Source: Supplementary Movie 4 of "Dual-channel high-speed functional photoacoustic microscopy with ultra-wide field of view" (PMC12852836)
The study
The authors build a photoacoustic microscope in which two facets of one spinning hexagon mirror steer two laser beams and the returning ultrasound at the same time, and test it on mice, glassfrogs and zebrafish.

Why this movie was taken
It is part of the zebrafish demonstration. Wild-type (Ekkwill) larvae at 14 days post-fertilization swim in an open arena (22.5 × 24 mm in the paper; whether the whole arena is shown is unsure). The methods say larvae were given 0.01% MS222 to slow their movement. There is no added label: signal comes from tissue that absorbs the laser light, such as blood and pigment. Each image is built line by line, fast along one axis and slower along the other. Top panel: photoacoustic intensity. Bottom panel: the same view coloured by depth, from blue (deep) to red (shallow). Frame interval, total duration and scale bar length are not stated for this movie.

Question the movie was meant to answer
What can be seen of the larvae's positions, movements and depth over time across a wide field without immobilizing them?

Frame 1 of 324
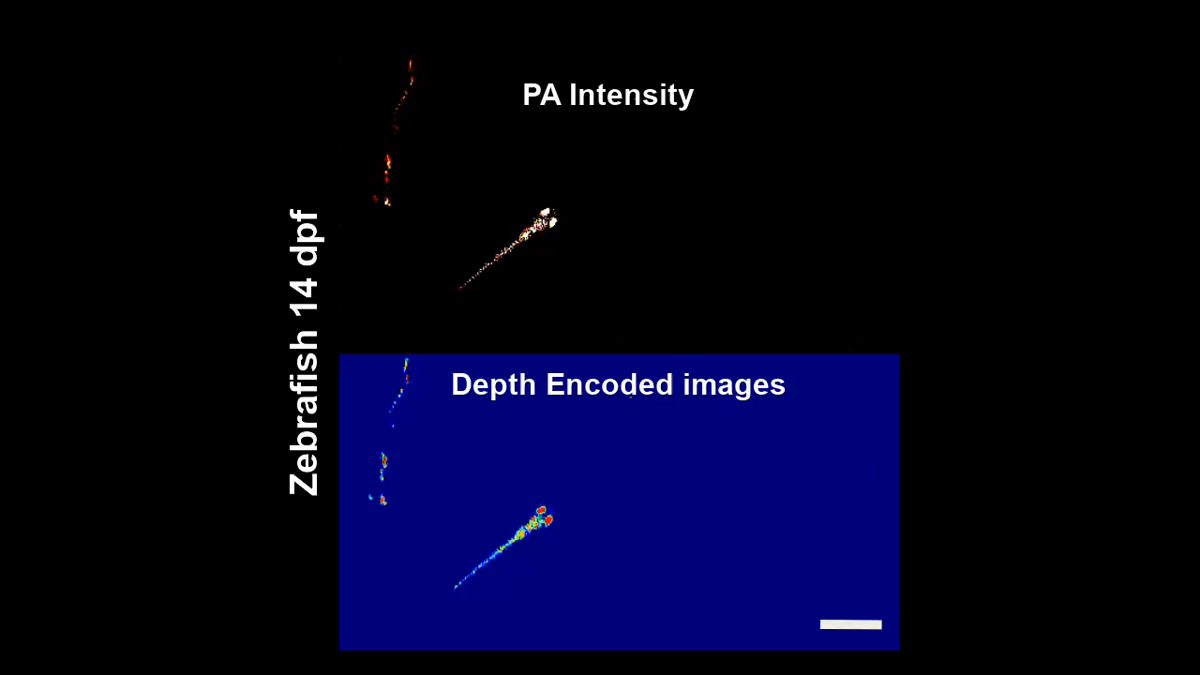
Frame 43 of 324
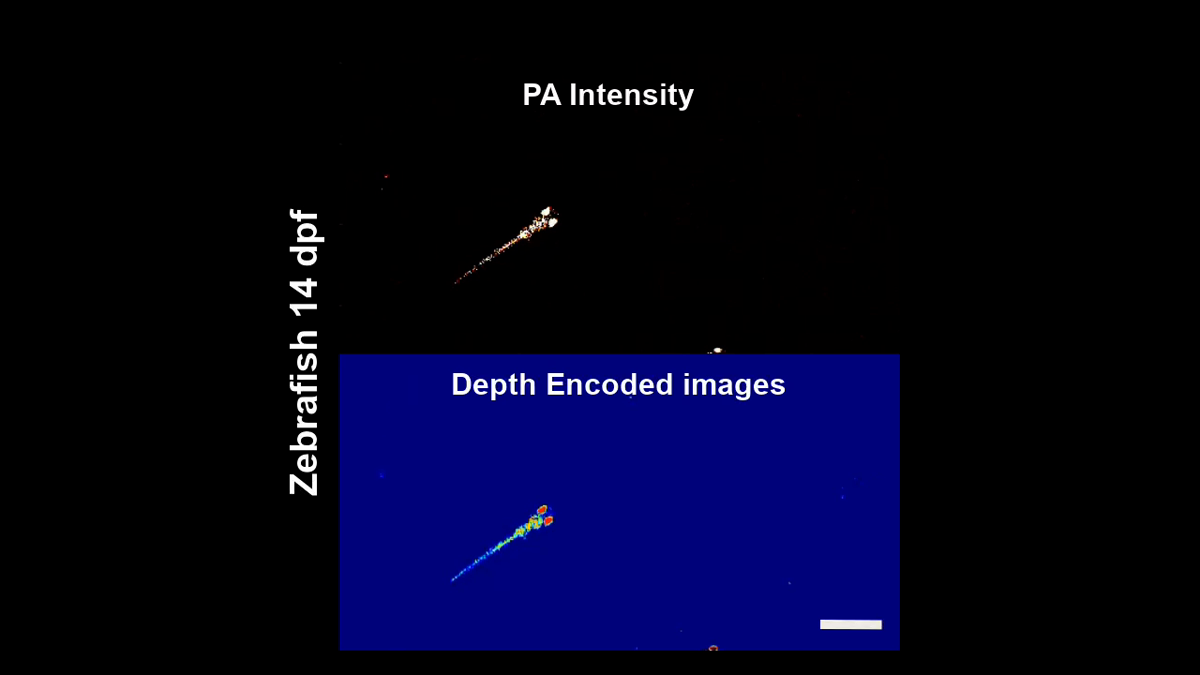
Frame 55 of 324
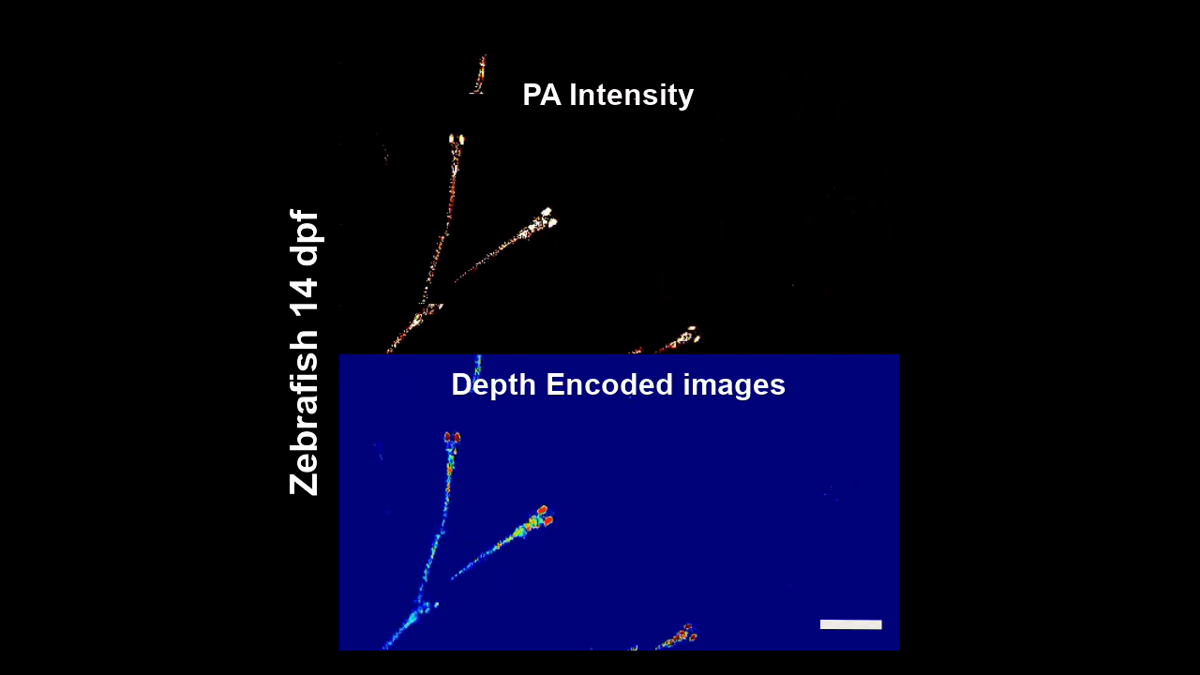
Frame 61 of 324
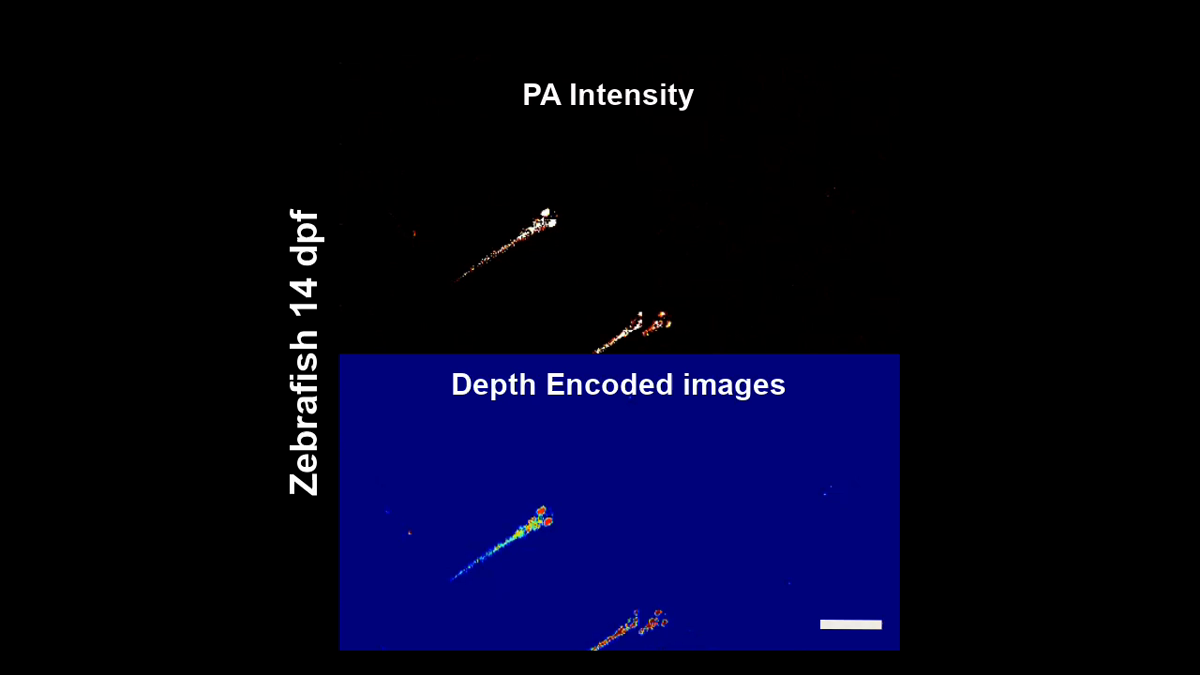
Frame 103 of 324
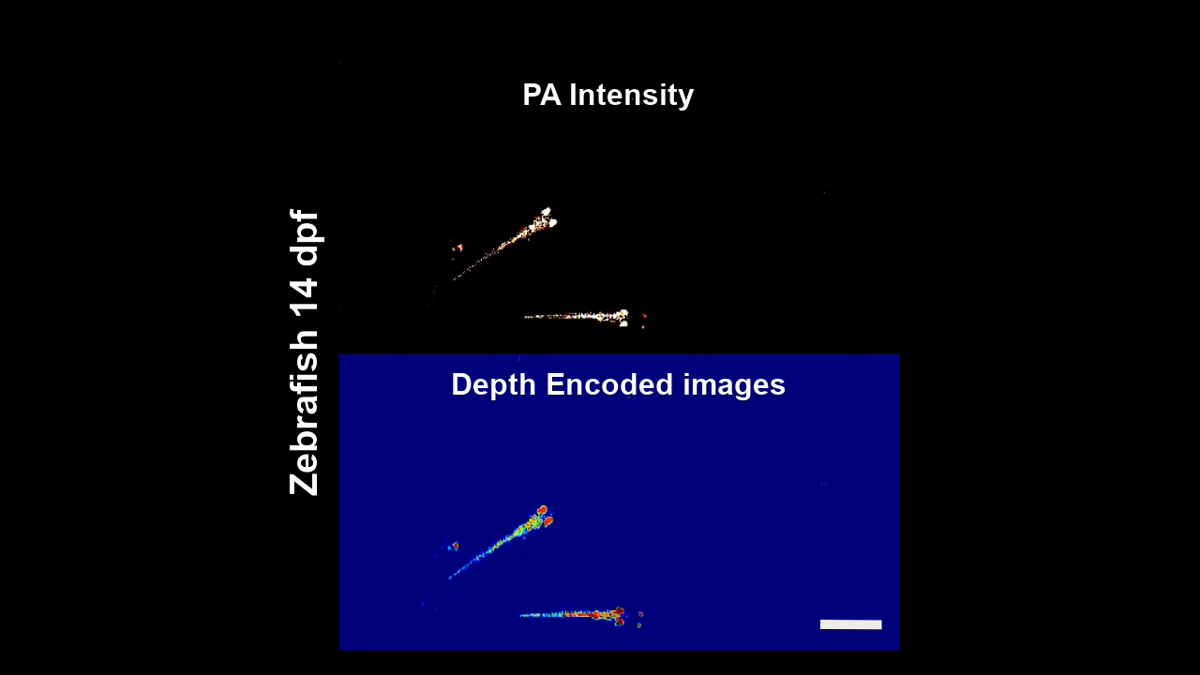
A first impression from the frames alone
A darting larva is recorded several times in one image, as if it travelled with or ahead of the scan. Seen: at frame 55, aligned pieces of fish run from one arena edge to the opposite edge, all heading the same way, and all are gone at frame 61. Inference: if they are one animal, its average speed along the slow scan axis was close to that of the advancing scan. This may be chance, but the fish could also have been driven or startled forward by the sweep. The cut pieces also hold timing information within one image: each gap gives a bout distance and each intact piece a pause.

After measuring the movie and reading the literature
One darting fish probably recorded repeatedly by scan
One image of about 54 shows what is probably a single young zebrafish several times over, because it darted ahead of a slowly advancing scan line and was scanned again at each stop; whether the scan startled it could not be properly tested.

First, the limits. The main effect is seen in 1 of about 54 images of Movie 4 and in 0 of 60 images of Movie 3. Identity of the fish could not be tested by pigment, and whether the sweep startled it could not be tested properly.

Zebrafish larvae often move in abrupt darts separated by rests (established knowledge). This microscope builds each picture row by row, about 15 s for a full field, so a fish that darts meanwhile can be recorded in several places.

Image idx9 (frames 55-60) shows that. A trunk and head rise from the bottom edge and are cut flat in the eye rows at y=304. A tail begins on the adjacent row, and its body ends in complete eyes at y 134-139. A third piece starts abruptly at y=93 and leaves at the top; it has no visible head. The preceding image has a head near the same lower corner, and the following image has none of the pieces. The middle piece is 172 px long, against 91-119 px for three resting fish. A sideways break divides it into 101 and 71 px, suggesting one full body and the rear of an earlier pose, though a smoothed step test did not confirm the break. Different head depth colours leave room for more than one fish.

The scan direction comes from other evidence. The stage reverses after each image. At the bottom edge all 6 even-to-odd image pairs resemble each other more than all 6 odd-to-even pairs (p=0.002), so odd images scan upward, the way this fish swam.

That agreement does not show driving. A body part seen on two rows must have averaged the scan's speed between them; a simple model of unstimulated fish gives three or more pieces only in with-scan swimmers. In Movie 3, 353 linked movers went up equally often after either scan direction (61% and 62%; image-level p=0.76). Against my reading, the 13 largest displacements lean the driven way (p=0.10), but several are false links. The first piece is also cut at its eyes, which fits a startle once.

Stitching is unlikely: seam cuts are vertical near x=640, and these are horizontal and elsewhere.

The source paper gives the scan mechanism, but neither the passages read nor Figs 1 and 4 report the repeated fish. The effect is a known rolling-shutter distortion. What remains is practical: fish counts and shapes in single images need care, and capture bias must be removed before asking whether the sweep disturbs larvae.

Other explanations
1. Several fish in file (about 0.12). For: head depth colours differ; no pigment match. Against: cut and start on adjacent rows, one head at that corner in idx8, all gone in idx10.

2. Channel-overlap or stitching duplicate (about 0.02). For: idx10, 50 and 52 show bodies cut at a vertical seam near x=640. Against: idx9 cuts are horizontal, at x 418-482.

3. Video blending or spliced frames (about 0.01). Against: pieces constant through frames 55-60 and absent on both sides.

4. Driven or startled by the sweep (a cause added to the best explanation; about 0.1). Not properly testable here.
For: lasers are visible (532, 558 nm) and the stage moves the sample; P1 is cut as the line reaches its eyes. In Movie 3 the largest linked displacements lean the driven way: over 20 px, 1 of 6 went up after downward scans and 5 of 7 after upward scans (Fisher p=0.10); over 15 px, 5 of 12 and 9 of 11 (p=0.09). On viewing, several of those links join the wrong fish or body part, so this is unreliable.
Against: over all 353 movers above 6 px, 61% and 62% went up, image-level difference p=0.76. The other two move rows (236, 93) are not eye crossings. In Movie 4 a bright spot stayed in the head box of four settled fish in 141 of 141 consecutive pairs, but these were chosen because they stayed.

5. Optomotor following (about 0.02). Latency exceeds 1.5 s and is strongly longer below 10 mm/s; the scan is about 1.5 mm/s (22.5 mm in 15 s), and the fish had MS222.

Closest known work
Nearest, opened: PMC13289718. It describes the rolling-shutter effect in point- and line-scanning instruments: rows are captured in sequence while the scene moves. Same mechanism. What is left is only an example: a swimming larva recorded as separate copies in photoacoustic microscopy.

PMC9514119 (opened): real-time volumetric optoacoustic imaging of freely swimming larvae, including light-induced responses in mutants. Same animal and modality family; no repeated copies in the passages read.

PMC4436576 (opened): latency of swimming to whole-field motion in head-restrained larvae; bears on the optomotor rival.

PMC6953065 (opened): moving gratings plus flow move larvae; bears on light and stage cues.

PMC10708802 (search abstract only): velocity from motion distortion in scanning LiDAR; same idea of reading motion from scan timing.

PMC8599482 (search abstract only): light-stimulus intensity and startle habituation in larvae.

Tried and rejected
- Whole-movie row-band comparison in Movie 4 did not give scan direction; the bottom strip while the bottom fish moved did. Movie 3 agrees: fraction moving in the top third 0.139 even-to-odd and 0.071 odd-to-even, bottom third 0.191 and 0.310.
- Uncorrected Movie 3 displacement differed by parity (-1.16 and +0.56 px), but whole-image shifts also alternate; after static-offset subtraction the difference vanished (p=0.76).
- The large-displacement subset leans towards driving (p about 0.1) but includes mislinked fish.
- The broken, downward-heading fish in idx0 was not counted: the first image is duplicated and its scan direction uncertain.
- The smoothed step test for P2's break was inconclusive.
- Dart speed is not given, as the pixel scale is unknown.
- Movies 1, 2, 5 and 6 show no swimming zebrafish by their captions and were not opened.

